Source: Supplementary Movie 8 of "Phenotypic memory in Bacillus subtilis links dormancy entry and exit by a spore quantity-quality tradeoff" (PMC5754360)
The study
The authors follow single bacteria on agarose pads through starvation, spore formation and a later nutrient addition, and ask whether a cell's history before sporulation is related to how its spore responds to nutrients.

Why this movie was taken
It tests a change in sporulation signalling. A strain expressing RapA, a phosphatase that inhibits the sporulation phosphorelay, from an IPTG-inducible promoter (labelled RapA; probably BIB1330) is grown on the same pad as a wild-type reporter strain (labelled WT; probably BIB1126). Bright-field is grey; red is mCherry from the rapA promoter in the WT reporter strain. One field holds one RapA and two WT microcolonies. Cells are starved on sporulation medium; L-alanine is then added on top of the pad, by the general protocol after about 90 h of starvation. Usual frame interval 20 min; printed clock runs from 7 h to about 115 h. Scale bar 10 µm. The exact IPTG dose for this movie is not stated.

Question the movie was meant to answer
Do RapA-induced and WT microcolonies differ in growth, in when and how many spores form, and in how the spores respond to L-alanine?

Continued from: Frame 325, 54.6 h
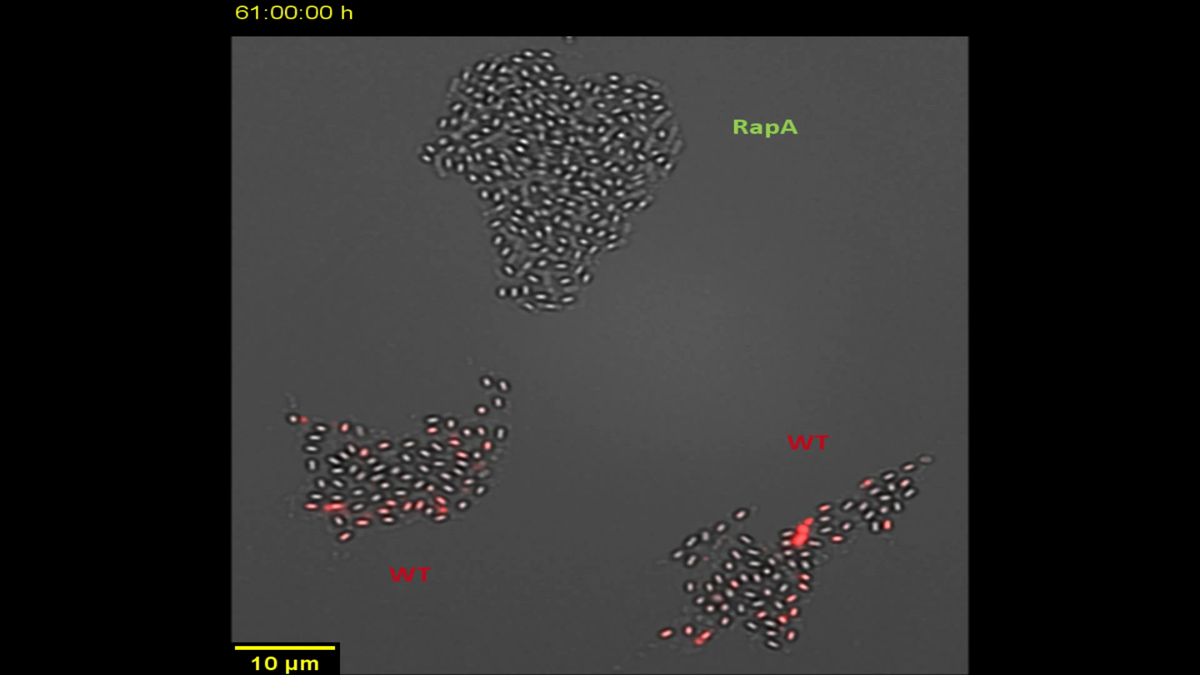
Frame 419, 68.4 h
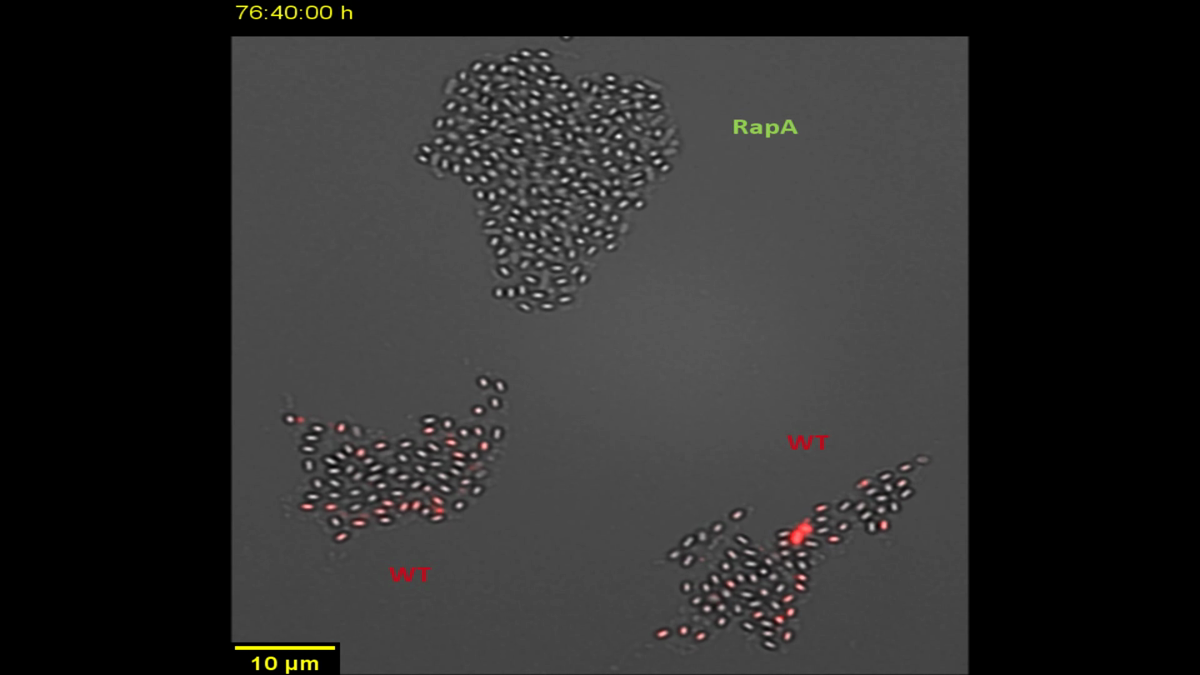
The system has nearly settled into dormancy, with only a few late WT cells still finishing. In the lower band of the less elongated microcolony, the last conspicuously bright rod dims and by about 66:20 h leaves a separate, mCherry-marked spore. A bright rod at the lower tip of the long-armed microcolony does the same by about 63:40 h. Both support late sporulation as the usual end for high-rapA cells. The cluster at the base of the long arm stays bright and becomes slightly more compact, its fate still hidden.

WT spores keep both their refractility and their mCherry for hours, as expected if a dehydrated core protects the enclosed protein and little turnover occurs. In the RapA microcolony, the remaining mother-cell outlines fade slightly, while a few pale rods persist on the right flank.

I see no clear germination or outgrowth in either strain. A few pale bodies among the WT spores, perhaps immature or prematurely germinated, do not develop further. This gives a stable baseline for L-alanine.

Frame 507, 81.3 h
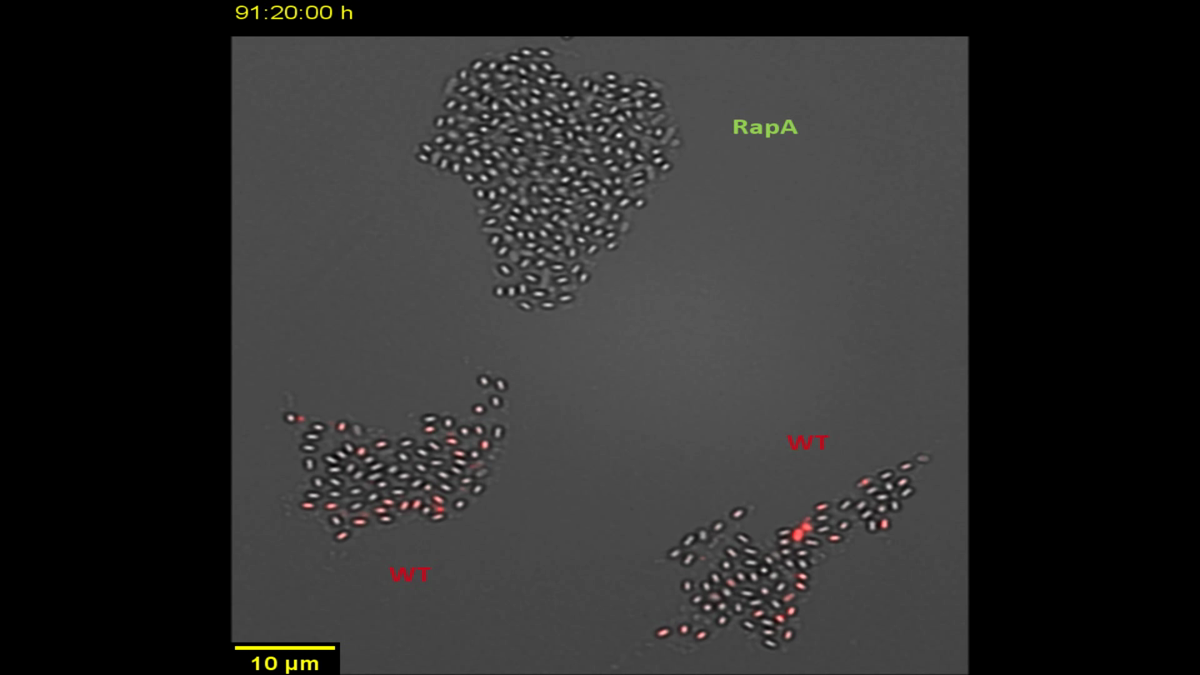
Both strains have held their spores dormant through about 15 more hours of starvation. Spores in the RapA and WT microcolonies keep their positions and refractility up to 91:20 h, so their cores are still dehydrated and I see no sign of germination. The printed clock is near the expected time of L-alanine addition, so it either has not been added or has not yet acted. WT spores also keep their uneven mCherry, as expected for protein locked in a dormant core.

Only the last high-rapA cluster, at the base of the long arm, clearly changes. Its cells gradually lose mCherry signal, and the merged mass shrinks into a few small, compact bright bodies. The cells are probably finishing sporulation or leaking protein as they die; overlap and brightness still prevent me from telling which.

In the RapA microcolony, a few pale rods persist on the right flank without forming visible spores. After so long, they are probably dead or arrested rather than merely delayed.

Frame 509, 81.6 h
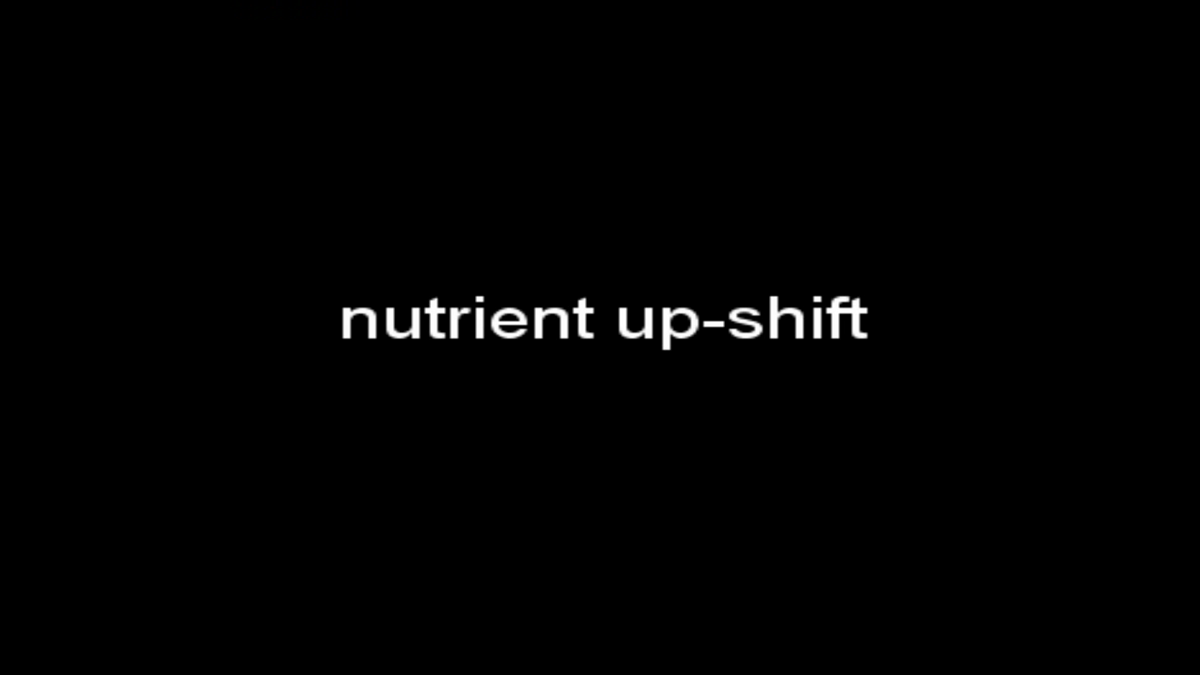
The spores now meet the nutrient shift: a title card marks L-alanine addition, but no cells are visible, so no response can be read yet. The card's placement suggests that L-alanine had not been added by 91:20 h. That resolves the doubt in my last note: the intact refractility of RapA and WT spores then was dormancy without the nutrient, not a failure to respond to it.

L-alanine must diffuse through the pad before reaching germinant receptors, chiefly GerA. Germinating spores should then lose refractility as dipicolinic acid leaves and the core rehydrates. Outgrowth is a separate step: L-alanine can also be metabolised to pyruvate, but growing into a rod depends on enzymes and reserves packed into the spore. Late-formed RapA spores could therefore differ from WT at either step, and mCherry-marked WT spores offer a comparison within one strain.

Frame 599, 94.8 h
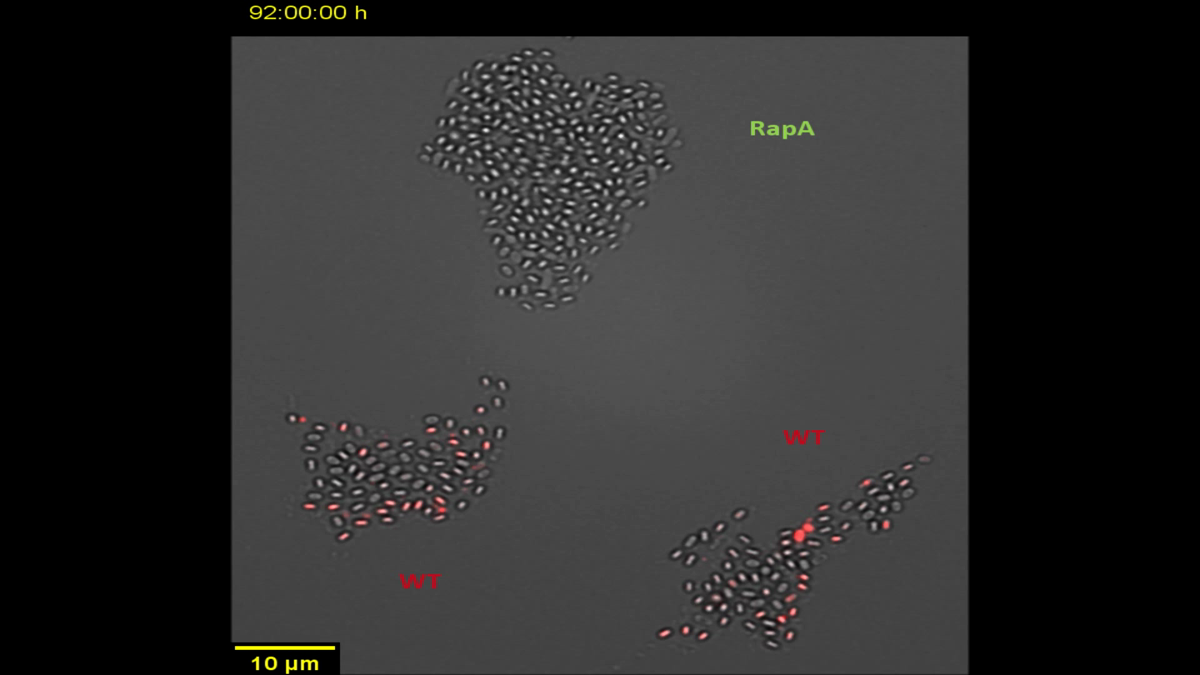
WT spores are beginning to germinate just after the shift. By the printed 92:00 h, only 40 minutes after the last starvation frame, roughly a tenth to a sixth of the WT spores have lost most of their core refractility, as expected when dipicolinic acid leaves and the core takes up water. These are low-mCherry spores that were bright at 91:20 h, clearest in the centre of the less elongated microcolony. Their strongly marked neighbours stay bright, so refocusing alone cannot explain the change. Most WT spores, and nearly all RapA spores, remain refractile. L-alanine may still be diffusing through the pad, or their GerA response may still be in its lag. No cell has grown out.

The two strains enter this test unequally: the RapA microcolony holds nearly three times as many refractile spores as either WT one, about 200 against about 70. WT spores still carry uneven mCherry, so promoter history remains readable. The pale RapA rods on the right flank have not resumed growth.

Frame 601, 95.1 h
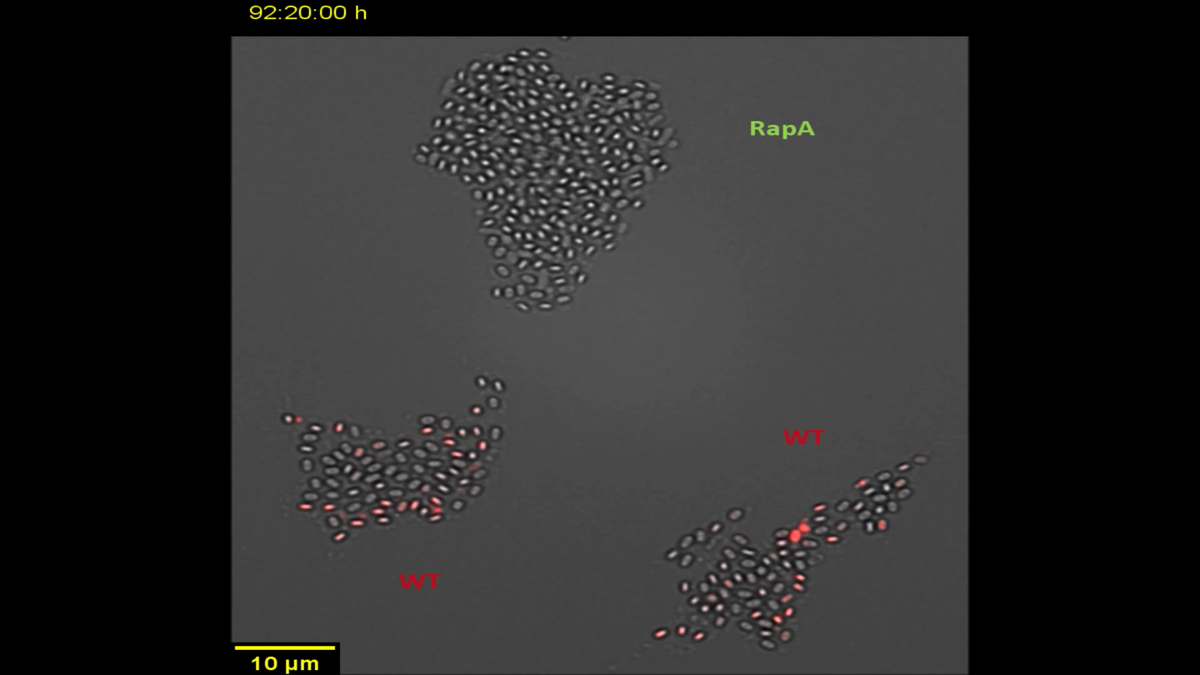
WT spores are now germinating in response to L-alanine. In the 20 minutes to 92:20 h, many spores in both WT microcolonies go from sharp bright cores to broader, evenly grey ones, as expected when dipicolinic acid leaves, the cortex is degraded and the core takes up water. About a third have now done so. Refocusing is an unlikely cause, because immediate neighbours stay bright.

The spores that turn grey are mostly low- or faint-mCherry ones, while most strongly marked spores along the lower edges remain refractile. This suggests that late, high-rapA spores respond more slowly, but it is not a strict rule: a marked spore at the underside of the long arm broadens too, still holding its mCherry.

RapA spores mostly stay bright, with only about a tenth greying, chiefly at the lower tip, so their response appears to lag so far. No spore has grown out in either strain.

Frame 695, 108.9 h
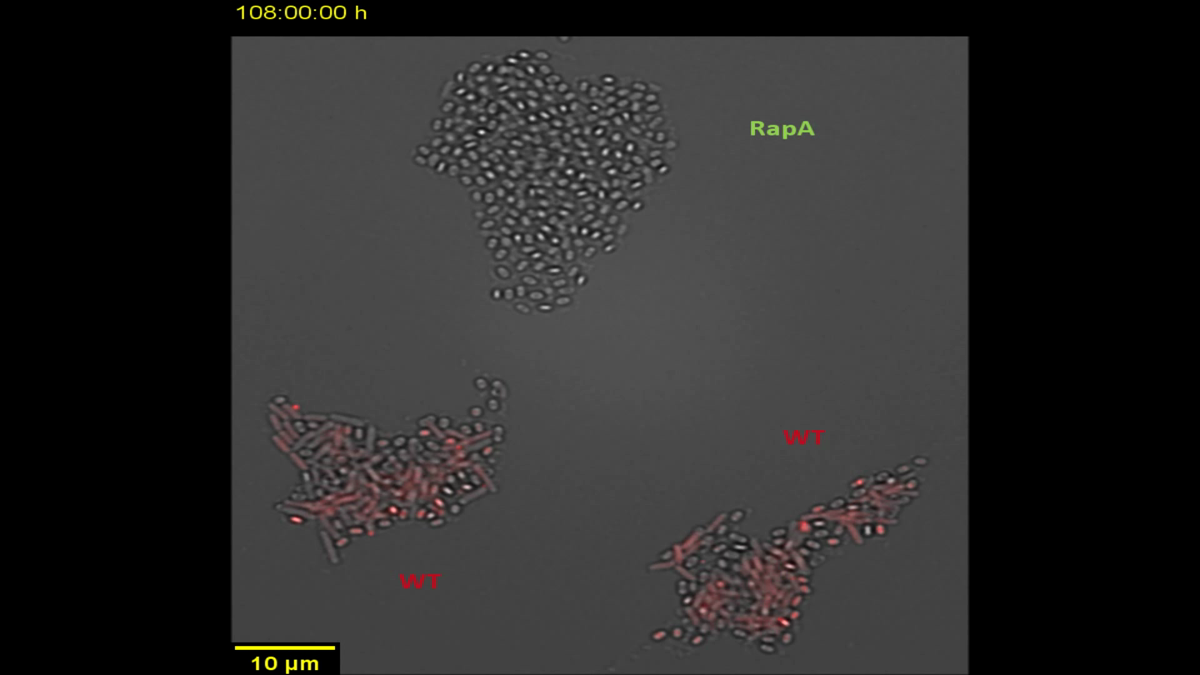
L-alanine is now exposing its sharpest difference between the strains in outgrowth, on top of a smaller one in germination. Germination levels off by about 95:00-98:00 h: roughly four-fifths of WT spores have lost refractility, but only about half of the RapA spores, so the RapA response is slower and also less complete. Even the many RapA spores that do turn grey form no rod by 108:00 h.

WT spores begin elongating by about 99:40-100:20 h, several hours after greying; rods become numerous by 105:20 h and crowd both microcolonies by 108:00 h. The first rods are dark, and most strongly marked spores still have not grown out although many have greyed, linking earlier sporulation to better revival. Some unmarked WT spores also stay behind, however. Alanine dehydrogenase turns L-alanine into pyruvate; other work finds that it is a limited resource, diluted by divisions before sporulation, and that it controls revival on L-alanine (PMC7784978), so late spores probably carry too little.

Between 105:20 and 108:00 h, WT rods gain mCherry almost everywhere, so they are newly expressing from the rapA promoter, perhaps through renewed ComA activity. The larger bright body in the long-arm cluster fades and disappears between 100:20 and 101:20 h without a visible rod, probably lysing.

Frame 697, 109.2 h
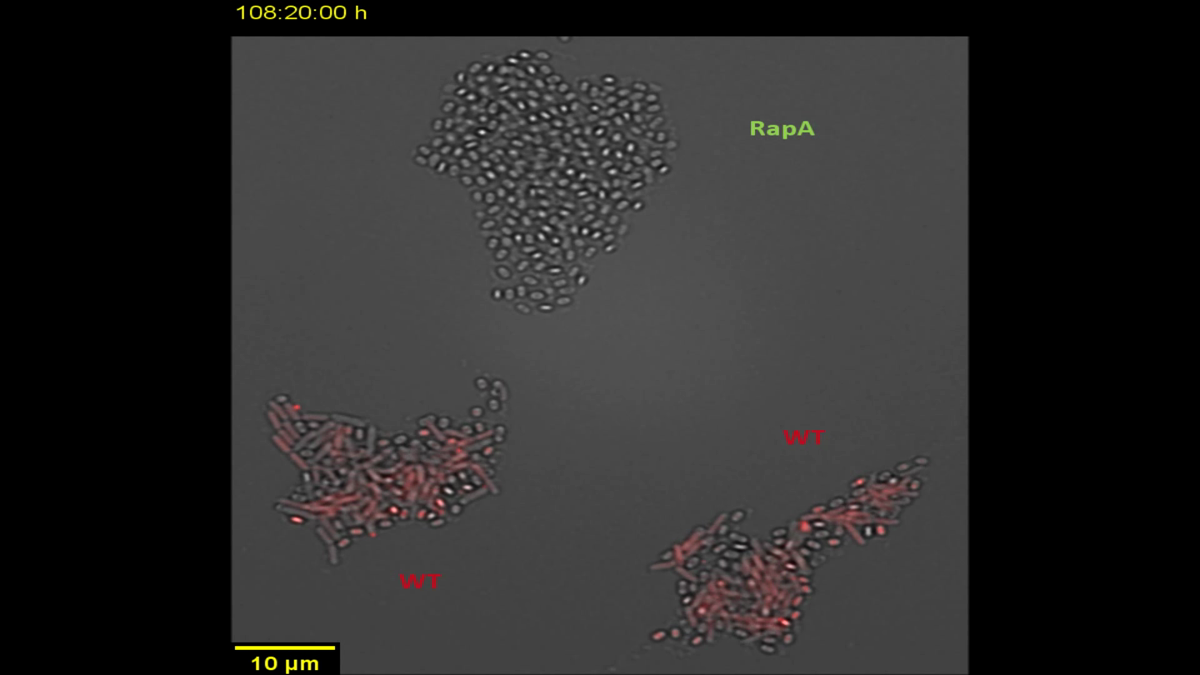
Revived WT cells keep growing on L-alanine, but only modestly in these 20 minutes. In the less elongated microcolony, rods at the upper left edge push slightly outward, and the dark rod jutting below now looks like two shorter segments, perhaps a first division after outgrowth. Rods along the long arm pack a little more tightly and edge the spores at its tip outward. mCherry rises slightly at most, clearest in those upper left rods, so promoter output is probably still building as they grow. The strongly marked and dark spores that had stayed behind do not visibly start elongating.

RapA spores show no visible change: many remain grey and rod-free, others bright. With WT rods present for about eight hours, this looks like a long delay or failure in outgrowth. Low reserves after late sporulation remain my favoured guess, but more spores sharing the local L-alanine could also contribute.

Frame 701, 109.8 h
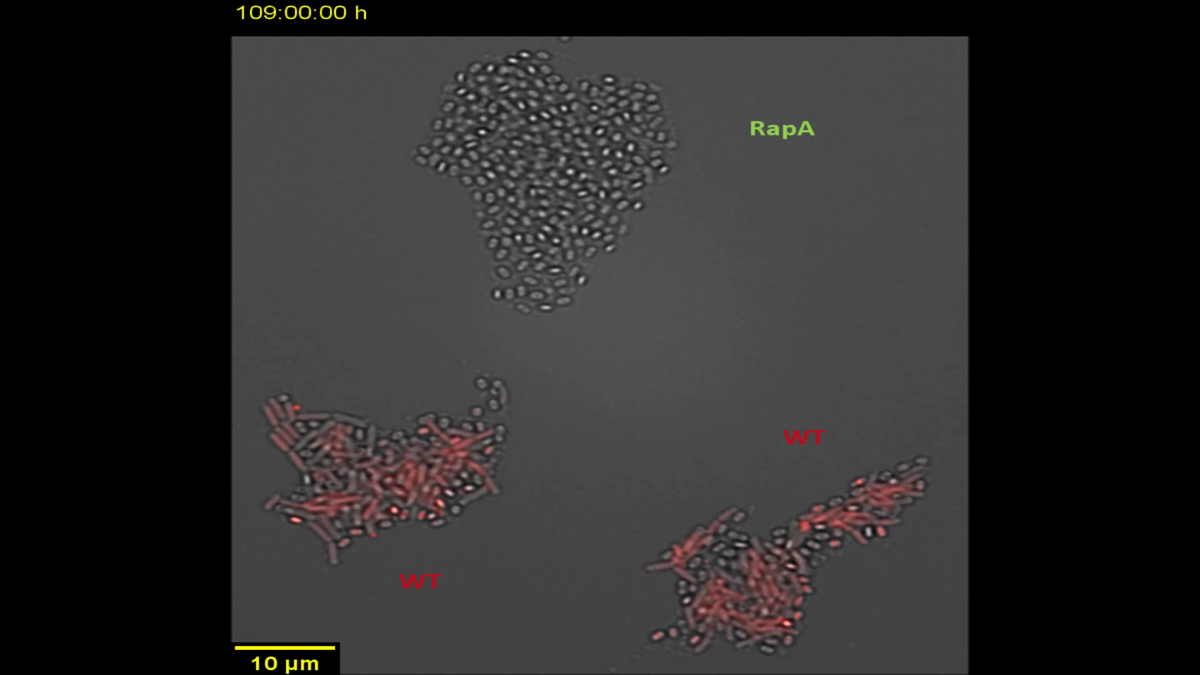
Revived WT cells are now in sustained growth, pushing their neighbours outward. In the less elongated microcolony, the rods at the upper left edge keep moving out and look like side-by-side pairs of short rods, probably sisters sliding past each other after division. At the lower left edge, a rod progressively extends beyond the margin. Rods at both ends of the long-armed microcolony also press outward, so L-alanine, with whatever the spores carried, supports more than a single burst of elongation.

mCherry rises modestly in many rods, most clearly at the upper right of the less elongated microcolony, consistent with continued rapA promoter activity, though crowded, overlapping cells could add signal there. The most strongly marked spores remain compact, as do many dark ones, so mCherry alone does not predict outgrowth.

RapA spores, both grey and bright, still form no rods, prolonging their outgrowth defect without yet separating delay from failure.

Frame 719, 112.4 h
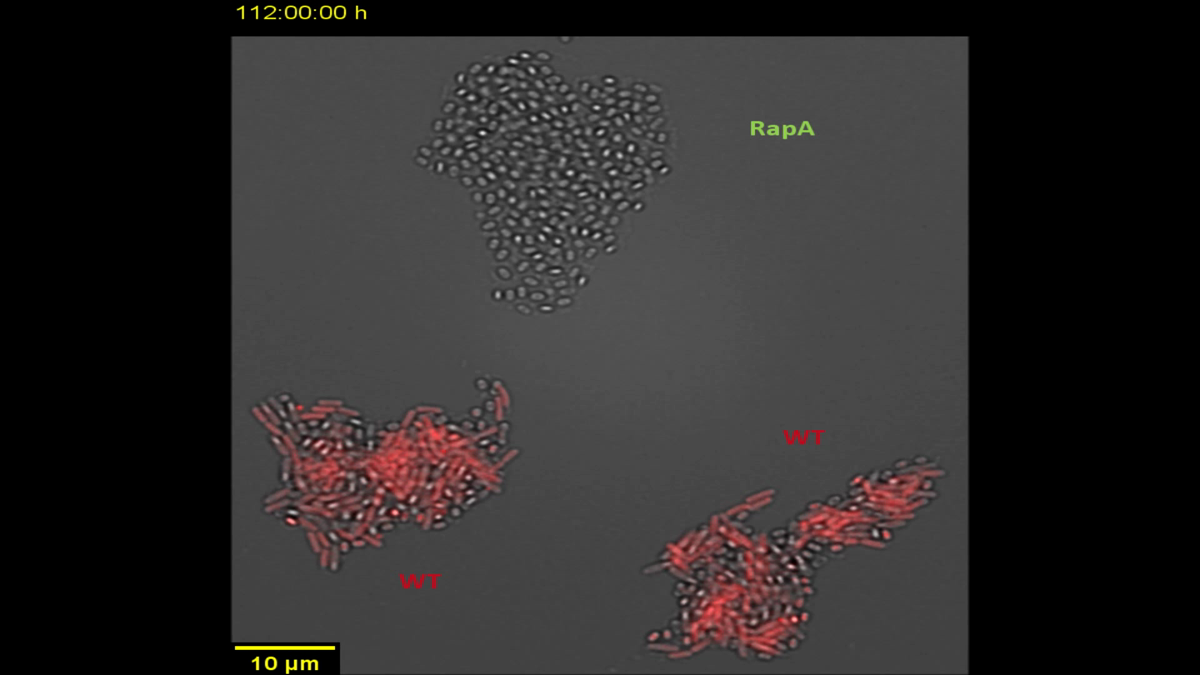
Revived WT cells are still growing and dividing, yet some are already starting to sporulate again. The jutting rod at the lower edge of the less elongated microcolony has a parallel partner by 110:20 h, while a new chain extends from the upper flank of the long-armed one from about 109:40 h and lengthens to 112:00 h. mCherry also rises in single-layer rods at the margins, so promoter activity probably persists; the strongest rise, in the crowded centres, may be partly cells stacking.

Bright bodies now form inside rods that grew out only hours before. In the group of rods at the upper left edge of the less elongated microcolony, body-free at 109:00 h, several develop one near a pole from about 110:40-111:20 h, and these brighten in place. Leftover spores cannot explain bodies inside such rods, and they lie in a single layer, so lensing by overlap is unlikely; they are most probably new forespores. Elsewhere, leftover spores still mix in.

RapA spores still form no rods, about 20 h after the addition. A few pale bodies on their right flank seem to fade, perhaps dead cells or failed germinated spores breaking down.

